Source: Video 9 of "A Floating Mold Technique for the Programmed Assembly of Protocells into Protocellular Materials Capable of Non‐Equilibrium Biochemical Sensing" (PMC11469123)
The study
The authors link synthetic protocells (proteinosomes, protein–polymer capsules; no living cells) into tissue-like protocellular materials (PCMs) inside floating PTFE molds, and test how enzyme-loaded PCMs respond to chemicals.

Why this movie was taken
It is one of two single-substrate experiments. Sixteen circular PCMs, 2 mm across, sit in a 4x4 array (columns x1–x4, rows y1–y4, labelled). Each is a 1:1 mix of unlabelled protocells holding glucose oxidase (makes H2O2 from glucose) or horseradish peroxidase (uses H2O2 to turn o-phenylenediamine, o-PD, into fluorescent 2,3-DAP). The solution is preloaded with o-PD; glucose is the diffusing substrate, with the mold's injection point left of x1. Fluorescence microscopy (excitation 480 nm, emission 510 nm) shows 2,3-DAP intensity in false colour; no colour key is visible, but blue is presumably low and red/white high. Scale bar 2 mm. No clock is printed; frame interval unknown. The number comes from the file's caption; Videos 6–8 show similar arrays.

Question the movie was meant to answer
When glucose diffuses into an array preloaded with o-PD, how does 2,3-DAP fluorescence change over time and position?

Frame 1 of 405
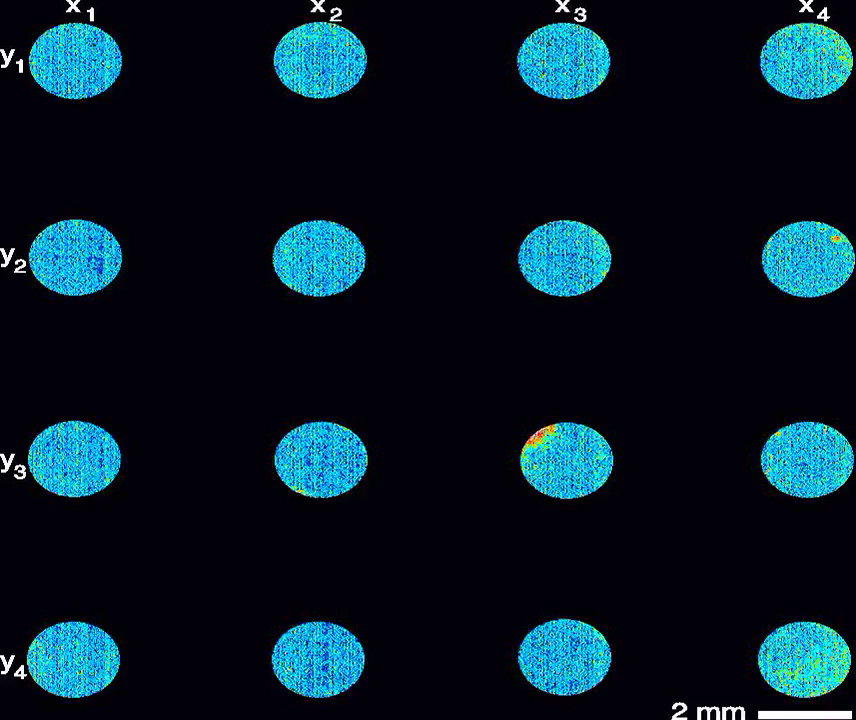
Each disc is a tissue-like material of linked, non-living protocells, whose protein–polymer membranes hold enzymes inside but let small molecules through. Glucose oxidase protocells use glucose and dissolved oxygen to make gluconolactone and H2O2. The H2O2 diffuses to neighbouring peroxidase protocells, which spend it oxidising o-PD to fluorescent 2,3-DAP. With o-PD already throughout the bath, glucose is the missing input, so each PCM should stay quiet until glucose reaches it. Glucose enters beyond x1, so the experiment asks whether the array turns its spreading gradient into a pattern of signal in time and space, with x1 expected to respond first and x4 last.

For now the cascade looks essentially idle. 2,3-DAP fluorescence is low and grainy in nearly all sixteen PCMs, and x1 is no brighter than the columns farther away, so there is no sign of a glucose front. The exceptions do not fit glucose arrival either: a strong patch on one edge of x3y3, a small spot in x4y2, and slightly raised signal in x4y1 and x4y4. They probably reflect local background, such as o-PD that has oxidised on its own, trapped fluorescent material or uneven illumination, and set a baseline against which later changes should be judged.

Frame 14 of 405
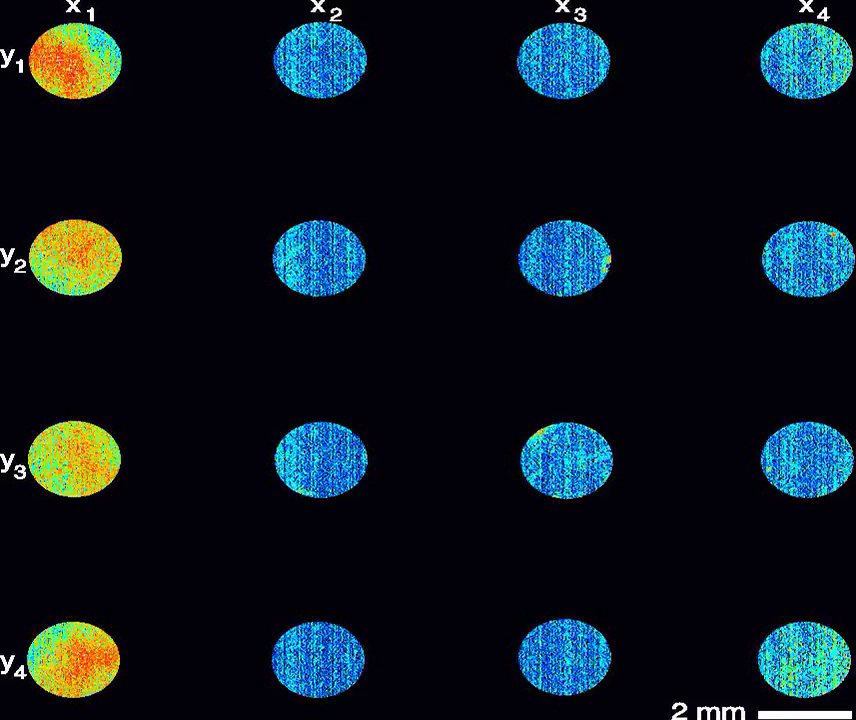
Glucose has reached column x1 and switched on the oxidase–peroxidase cascade there, so all four of its PCMs now fluoresce with 2,3-DAP. The two middle rows, y2 and y3, respond first and almost together (from about frame 3); y4 follows at about frame 7, then y1 at about frame 8. This order suggests glucose spreads outward from a source near mid-height, reaching the outer rows later. In y1 the signal starts on the side facing y2 and the injection point and spreads inward, as expected if glucose enters from that edge.

In y2 and y3 the steep rise then slows to near a plateau, probably because 2,3-DAP formation is nearing balance with its diffusion out, or because oxygen or o-PD is running short locally.

Columns x2–x4 have no established response, so neither glucose nor H2O2 escaping from x1 has reached them in clearly effective amounts. Their level jumps up and down together over the first five frames and then stays steady, which is a shared flicker in illumination or detection rather than chemistry. The x3y3 patch is different: it fades strongly within about ten frames while the rest of that PCM holds, so material there is probably washing out, bleaching or shifting.

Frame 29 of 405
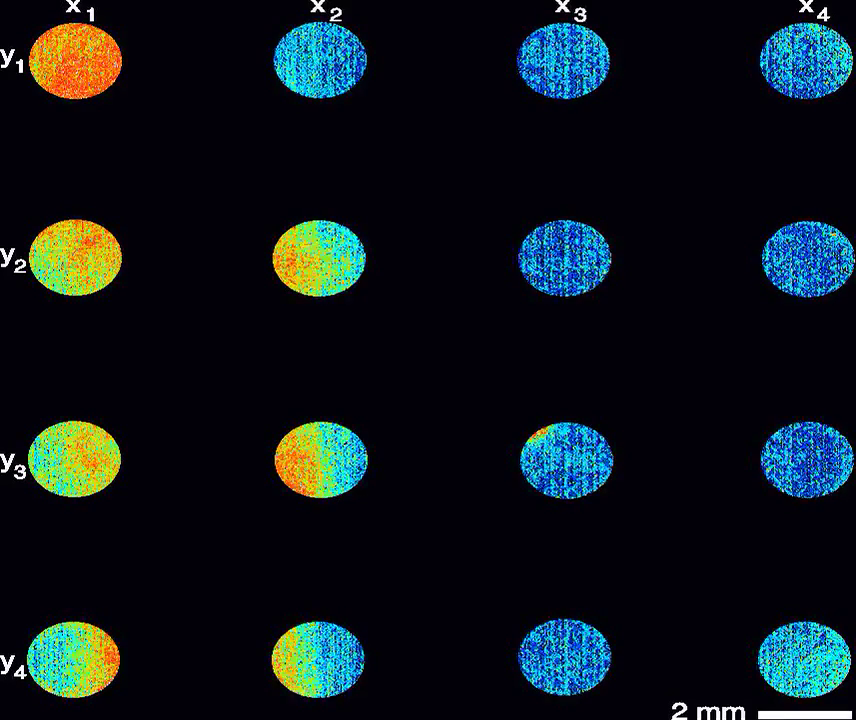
Glucose has now reached column x2 and is switching on the cascade there, in nearly the same row order as in x1: y3 and y2 first, then y4, with at most a faint rise in y1. In each responding PCM, 2,3-DAP appears on the side facing x1 and spreads inward, leaving the far half dim. That fits glucose entering from one side while the oxidase consumes some on the way, although H2O2 escaping from x1 could contribute.

In x1, 2,3-DAP now behaves partly like a passing wave. In y4 the strong zone has moved toward x2 while the injection side has dimmed; y1 brightened across to its far side, then evened out slightly below its peak. Behind the front, product loss is probably outpacing synthesis, through outward diffusion plus o-PD or oxygen depletion, or peroxidase inactivation by excess H2O2.

Columns x3 and x4 remain unresponsive. The x3y3 patch has brightened again, so my washout or bleaching explanation now looks doubtful.

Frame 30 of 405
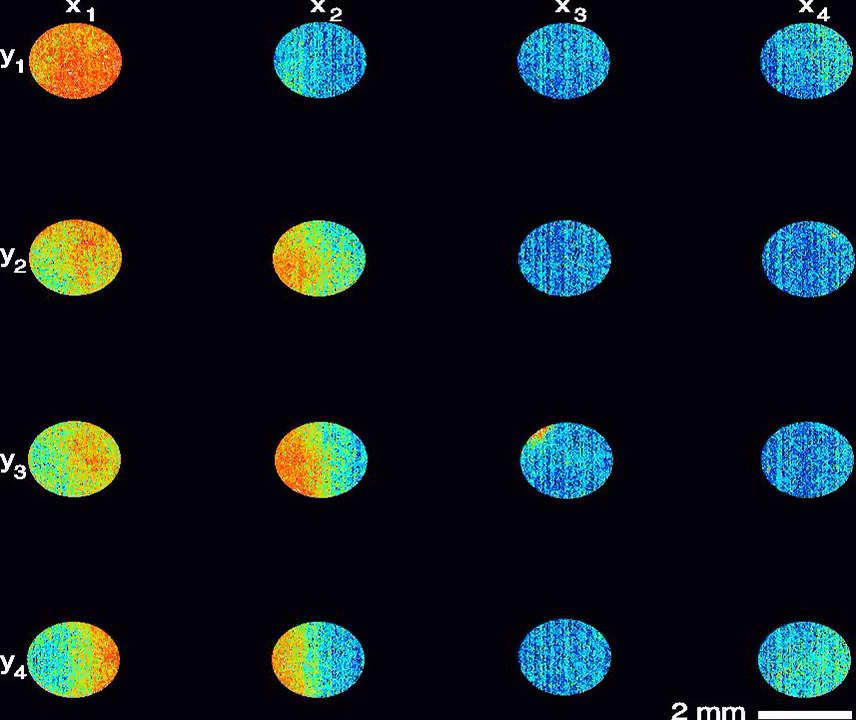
The cascade has barely advanced over this single frame step, and x2 is still only partly switched on. In its y2, y3 and y4 PCMs, 2,3-DAP remains concentrated on the side facing x1, with little clear movement into the far halves. In x2y1 the signal looks slightly higher on the edge facing x1 and y2, where glucose spreading from mid-height should enter first, but one frame is too little to call this the start of its response.

Most PCMs look a little brighter together, including x3 and x4. Their rise is diffuse, with no leading edge toward x2, whereas arriving glucose should switch on the near side of x3 before x4. A shared fluctuation in illumination or detection is therefore more likely than new 2,3-DAP synthesis. The x3y3 patch gains more than this shared shift and had already been strengthening over the preceding frames while the rest of its PCM stayed flat, so flicker alone does not explain it and something local is making or collecting fluorescent product there.

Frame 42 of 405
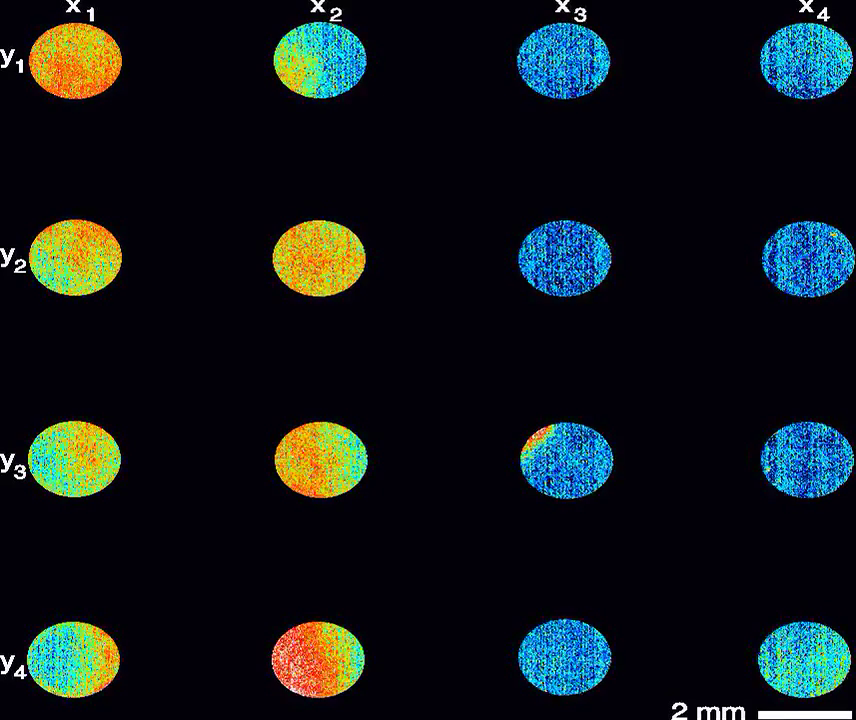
Glucose is now driving the cascade through column x2, and the fourth row has switched on. In x2y1, 2,3-DAP builds from the edge facing x1 and y2, confirming the response I left open. Product has spread across x2y2 and levelled off, while in x2y3 it extends into the far half as the x1-facing side dims slightly, much as in x1. x2y4, though later to respond, climbs to the strongest signal in the array. Timing and strength are therefore not set by distance alone. Outer-row PCMs also peak higher in the authors' array that had both substrates present throughout (Video 7), so a gentler glucose supply is not needed to explain x2y4; a larger surrounding share of o-PD or oxygen, more enzyme, or uneven detection could do it.

The x3y3 patch brightens and lengthens along its x2-facing edge while the rest of that PCM stays low. It may be an early local cascade response, or product collecting on material already there, but x3y2 and x3y4 remain quiet, so whether column x3 has begun responding is unclear.

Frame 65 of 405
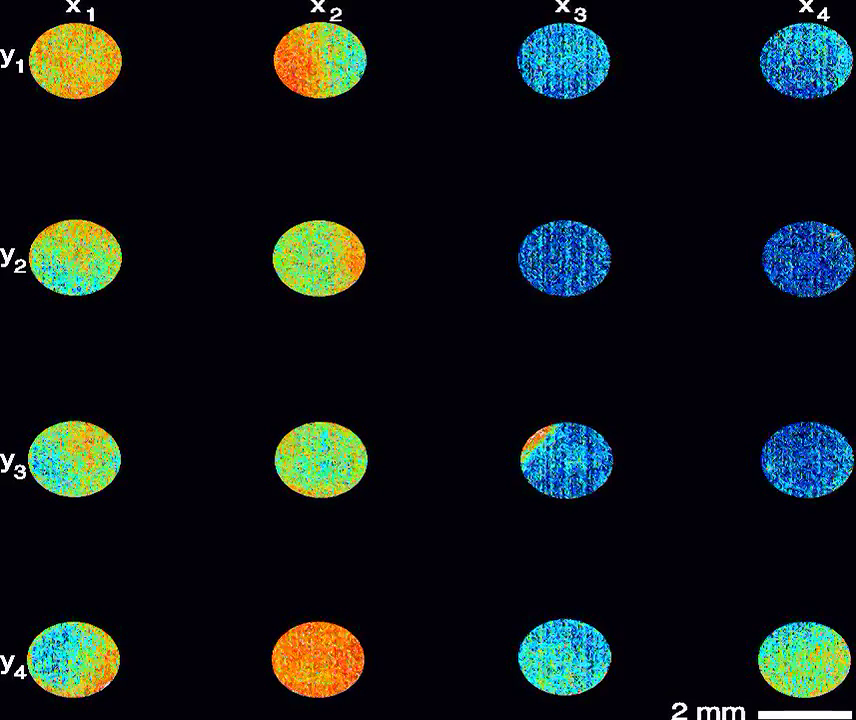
The cascade passes through column x2 as a wave, peaking and then declining as the x1 PCMs did. In x2y2 the 2,3-DAP maximum moves to the x3-facing side while the near side dims, so the levelling I noted there was a brief crest. x2y3 fills, then fades almost evenly; x2y4 fills to its far edge and then falls from its peak. x2y1, last to start, is still strengthening behind a front near its middle. Loss by diffusion is probably overtaking synthesis as peroxidase slows or o-PD runs short.

The bottom row now begins to respond farther out. x3y4 brightens from about frame 50, with more 2,3-DAP on its x2-facing and outer sides than toward its far inner side, so the cascade has probably started there. x4y4 rises at least as early and remains brighter, which argues against a simple front from x2 reaching x3 and then x4; another glucose path, local o-PD oxidation or a stronger local response could explain it. The x3y3 patch stays bright without spreading inward, which weakens my suggestion of an early cascade response there.

x4y2 and x4y3 drift down. Unresponsive PCMs in a sister array that no front reached (Video 8) also sink below their starting level, so this is probably a background shift rather than chemistry.

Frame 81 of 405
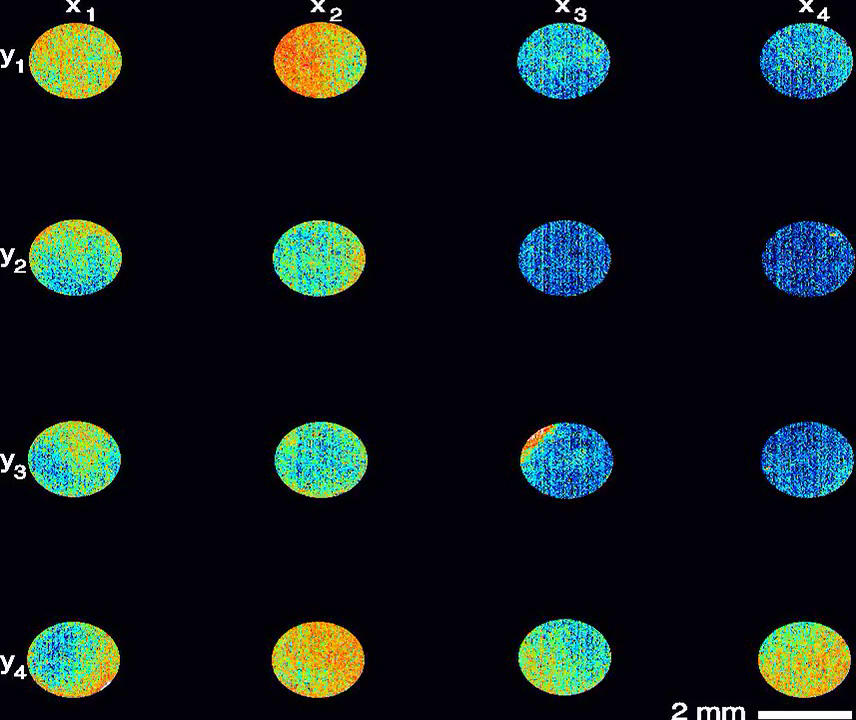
The x2 PCMs are now mostly past their peak, with 2,3-DAP loss outrunning synthesis. x2y2 keeps only a thin raised rim facing x3, x2y3 continues to fade, and x2y4 declines more slowly from its high peak. x2y1 is still filling: product spreads into its far half while its near side eases slightly. Column x1 also dims gradually. The simultaneous rises elsewhere argue against a simple drop in illumination, and are consistent with peroxidase slowing or o-PD running short behind the front.

The bottom row keeps switching on. x3y4 strengthens with a steeper difference between its x2-facing, outer side and its far inner side. That would fit glucose or H2O2 arriving from x2, but x3y4 shows the same bias in the authors' array with no diffusion front (Video 7), so the bias alone does not reveal the direction of supply. x4y4 keeps brightening and remains ahead of x3y4, so a front from x2 cannot easily explain both; a glucose path along the outer edge or local o-PD oxidation is possible. x3y1 begins a slight rise, mostly on its outer side.

x3y2, x4y2 and x4y3 stay near baseline, and the x3y3 patch persists without invading the rest of its PCM.

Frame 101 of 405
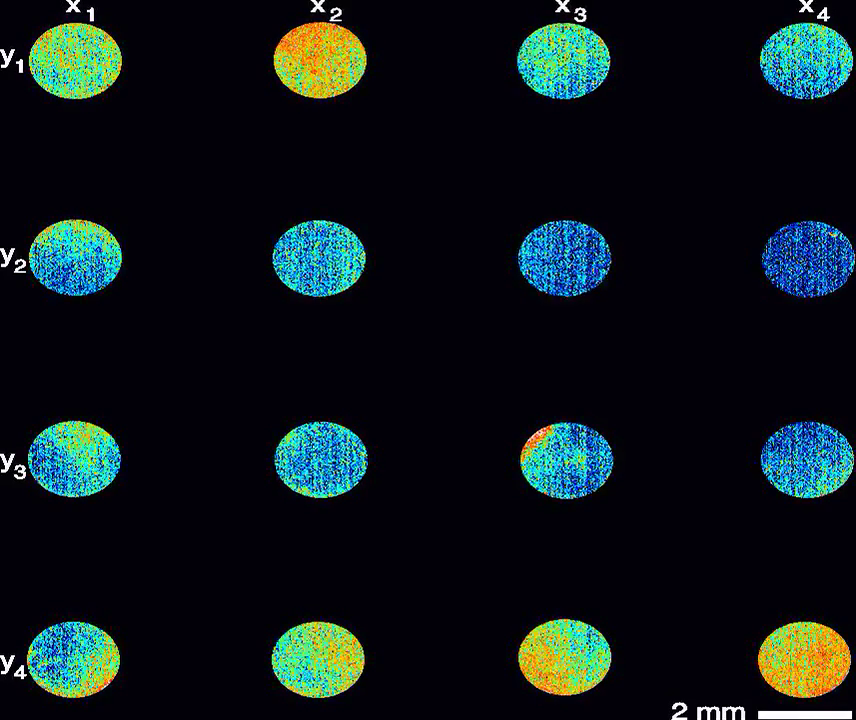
The cascade now spreads through the outer rows of x3 and x4 before the middle ones, the reverse of x1 and x2. x3y4 strengthens clearly, still highest on its x2-facing, outer side, while x4y4 climbs to a strong, nearly uniform signal. x3y1 and x4y1 rise more weakly, with x4y1 higher on its outer side. x4y3 begins to brighten on its y4-facing and outer edges, so local o-PD oxidation confined to x4y4 now looks less likely.

The delay between rows probably means glucose reaches the outer rows sooner, by flow or a faster path along the mold edge, or because the middle PCMs upstream consume it. The side on which each PCM brightens is weaker evidence. In the authors' array with no diffusion front (Video 7), x4y3 also brightens along its y4-facing outer edge and x3y4 on its x2-facing side, although all PCMs there start almost together. Outer edges may simply draw on more unspent o-PD or oxygen, and H2O2 or 2,3-DAP from x4y4 could add to x4y3.

x3y3 rises modestly beyond its bright patch, in the x2-facing half, so its cascade may be starting. x3y2 and x4y2 stay low.

Behind the front, x2y2 and x2y3 fall close to baseline and x2y4 fades from its x1-facing side. x2y1 fills its far half and evens out.

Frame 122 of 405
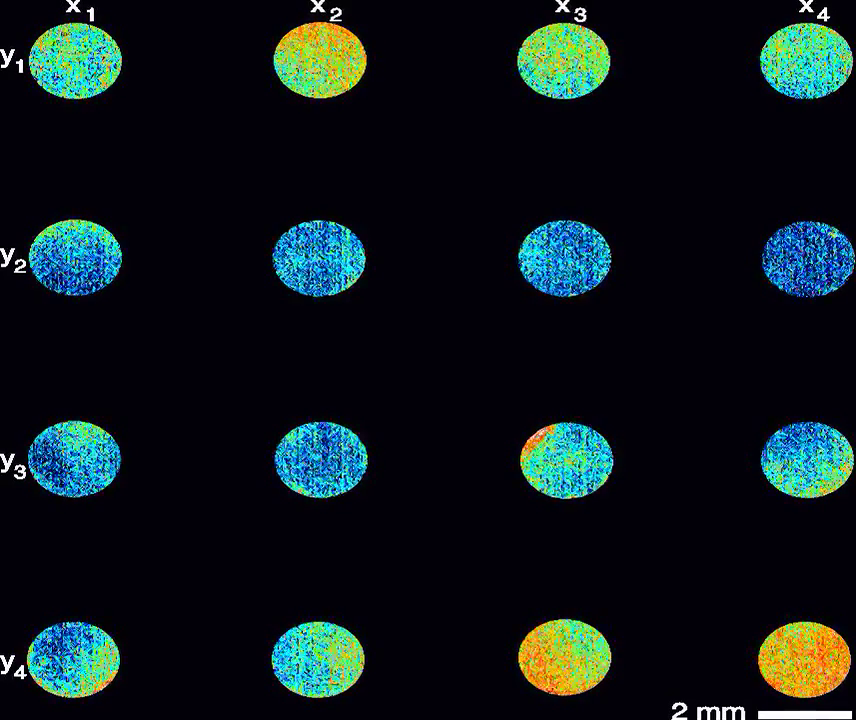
The cascade strengthens across the far half of the array, and the middle row y2 of x3 begins to join. In x4y3, 2,3-DAP builds at the edge facing y4 and the outer margin, then spreads inward while the side facing y2 stays low. x4y1 and x3y1 likewise strengthen with their outer sides ahead, whereas x3y2 rises slightly, most on its x2-facing side. Taken alone these biases suggest glucose arriving both around the outer edge and directly from x2. However, x4y3, x3y1 and x3y2 are biased toward the same sides in the authors' array with no front (Video 7), so uneven o-PD or oxygen supply, or detection, could shape them too. The late start of x3y2 is firmer: glucose reaches the middle of x3 only after the outer rows, probably because upstream PCMs consume it.

x3y3 now brightens well beyond its persistent patch, supporting a real cascade response there. x3y4 gains slightly, x4y4 holds near a plateau, and x4y2 remains near baseline.

x2y1 has passed its peak: it dims first on the side facing x1 and y2, where its response began. x2y4 and column x1 also keep fading, so product loss still follows the front.

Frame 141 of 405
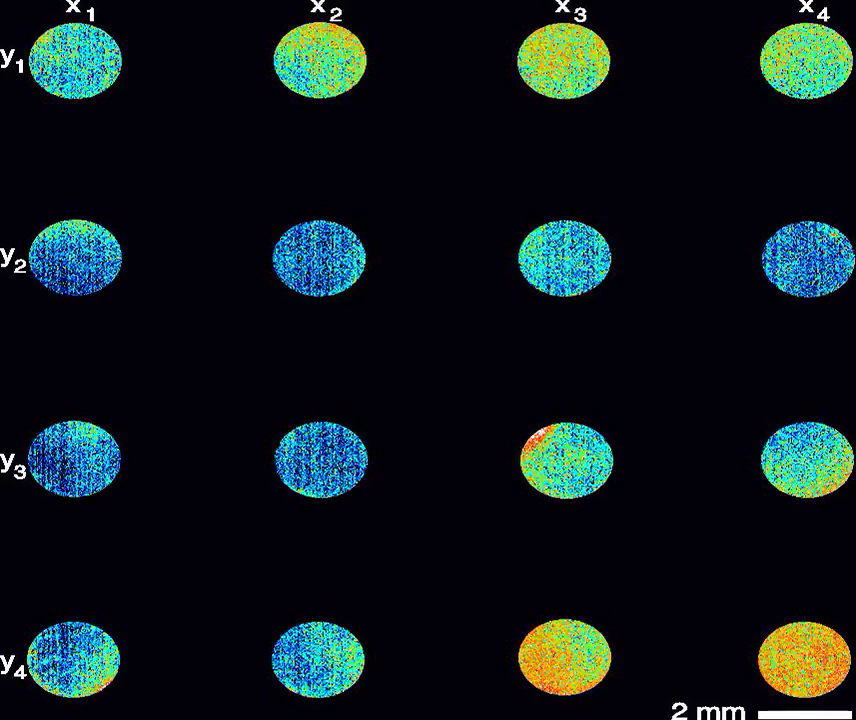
The cascade is now establishing itself through the far half of the array while it runs down in the near half. In x4y3, 2,3-DAP spreads inward from the side facing y4 and the outer margin, shrinking the dim zone facing y2; supply around the outside fits, though the outer edge may also simply hold more unspent o-PD or oxygen. x3y2 brightens across its whole width, staying slightly higher toward x2, so its cascade has clearly started. Its signal remains well below that of x3y4, perhaps because the x2 PCMs consume glucose on the way.

x3y3 rises beyond its fixed patch, x3y1 and x4y1 strengthen, and x3y4 changes little, its far inner side still well below the rest. A passing front would be expected to fill that side, so the difference looks more like a standing one. x4y4 holds its plateau, so synthesis and loss of product are probably near balance. x4y2, the last quiet PCM, rises faintly without a clear leading side, possibly the start of its response.

x2y1 keeps dimming from the side facing x1 and y2, and x2y4 from its x1-facing side. These losses alongside the gains elsewhere rule out a uniform illumination change.

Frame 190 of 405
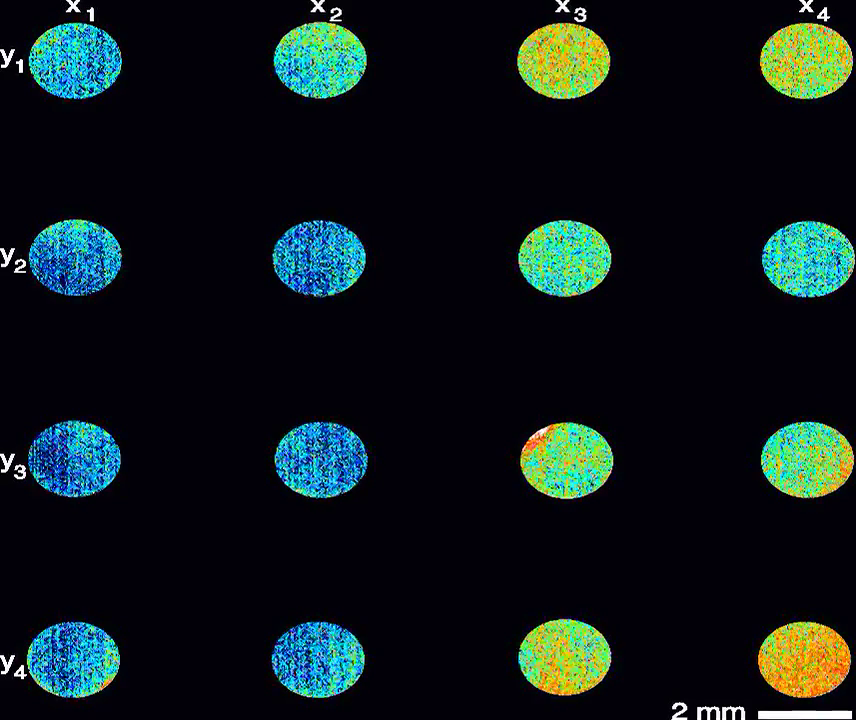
Every PCM has now run the cascade: x4y2, the last quiet one, switches on. Its 2,3-DAP rises almost evenly, with no side clearly ahead, so its lateness suggests that glucose, or H2O2 from its neighbours, finally reaches the middle of the far column, but the direction of supply is not visible. x3y2 brightens and loses its x2-facing bias. In x4y3 the dim zone facing y2 fills in, while the outer margin stays strongest. x4y1 also gains, and x3y1 approaches a plateau. A small shared upward step near frame 186 adds a little to most of these gains but is much smaller than the rises in x3y2 and x4y2.

The decline has now entered column x3. x3y4 has passed its peak and dims most on its x2-facing side, where its signal was strongest, whereas x4y4 stays high despite brightening earlier. Onset time alone therefore does not set how long a PCM stays bright. x3y4 may be losing product toward, and receiving less o-PD from, the spent region around x2. x2y1 and x2y4 keep fading, consistent with loss outpacing synthesis.

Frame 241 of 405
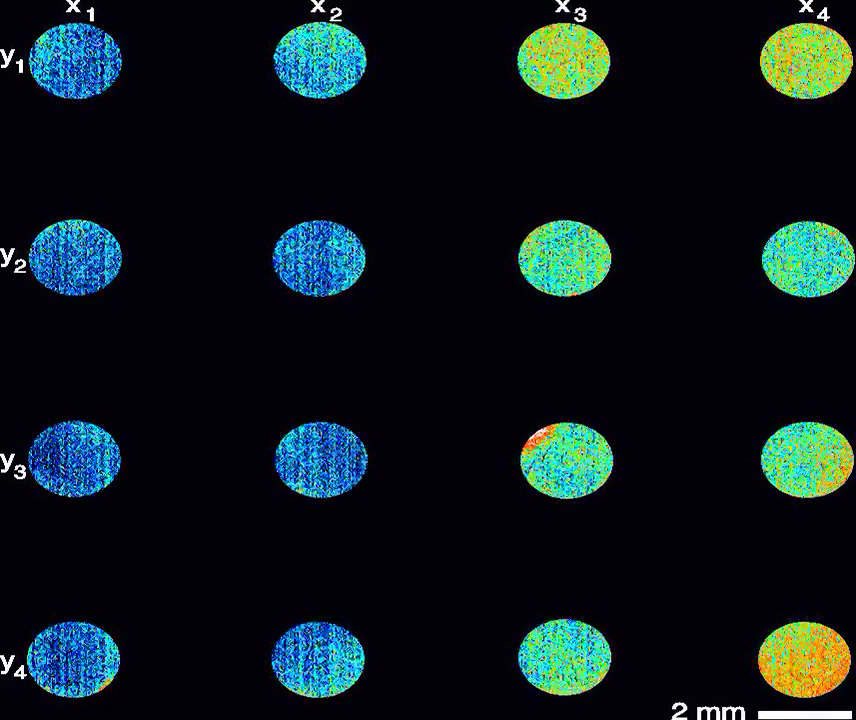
The decline now runs through column x3 while column x4 largely holds, so the array's pattern has reversed: the PCMs farthest from the injection point now hold the most 2,3-DAP. x3y4 fades steadily to well below its peak; its x2-facing side has lost its lead, and only the outer side stays slightly brighter. x3y1 and x3y3 (outside its fixed patch) begin a weaker decline. x4y1 stays near its plateau and x4y4 dips only slightly, so a shared drop in illumination cannot explain the x3 losses.

x3y2 and x4y2 level off at only moderate signal, x4y2 after a further small gain. They were late to respond, so they probably receive little glucose or work with o-PD already drawn down by their neighbours. x4y3 changes little and keeps its stronger outer margin.

In the near half, x2y1 sinks further and x1y1 slightly, while the other x1 and x2 PCMs are already close to their floor. Glucose probably still passes through them, so o-PD depletion or peroxidase inactivation is likelier than glucose shortage. In the authors' array fed with o-PD from the same side (Video 8), the x1 PCMs stay well above their floor to the end, which favours o-PD depletion here. Diffusion would then remove the remaining product, though H2O2-driven breakdown or bleaching could also contribute.

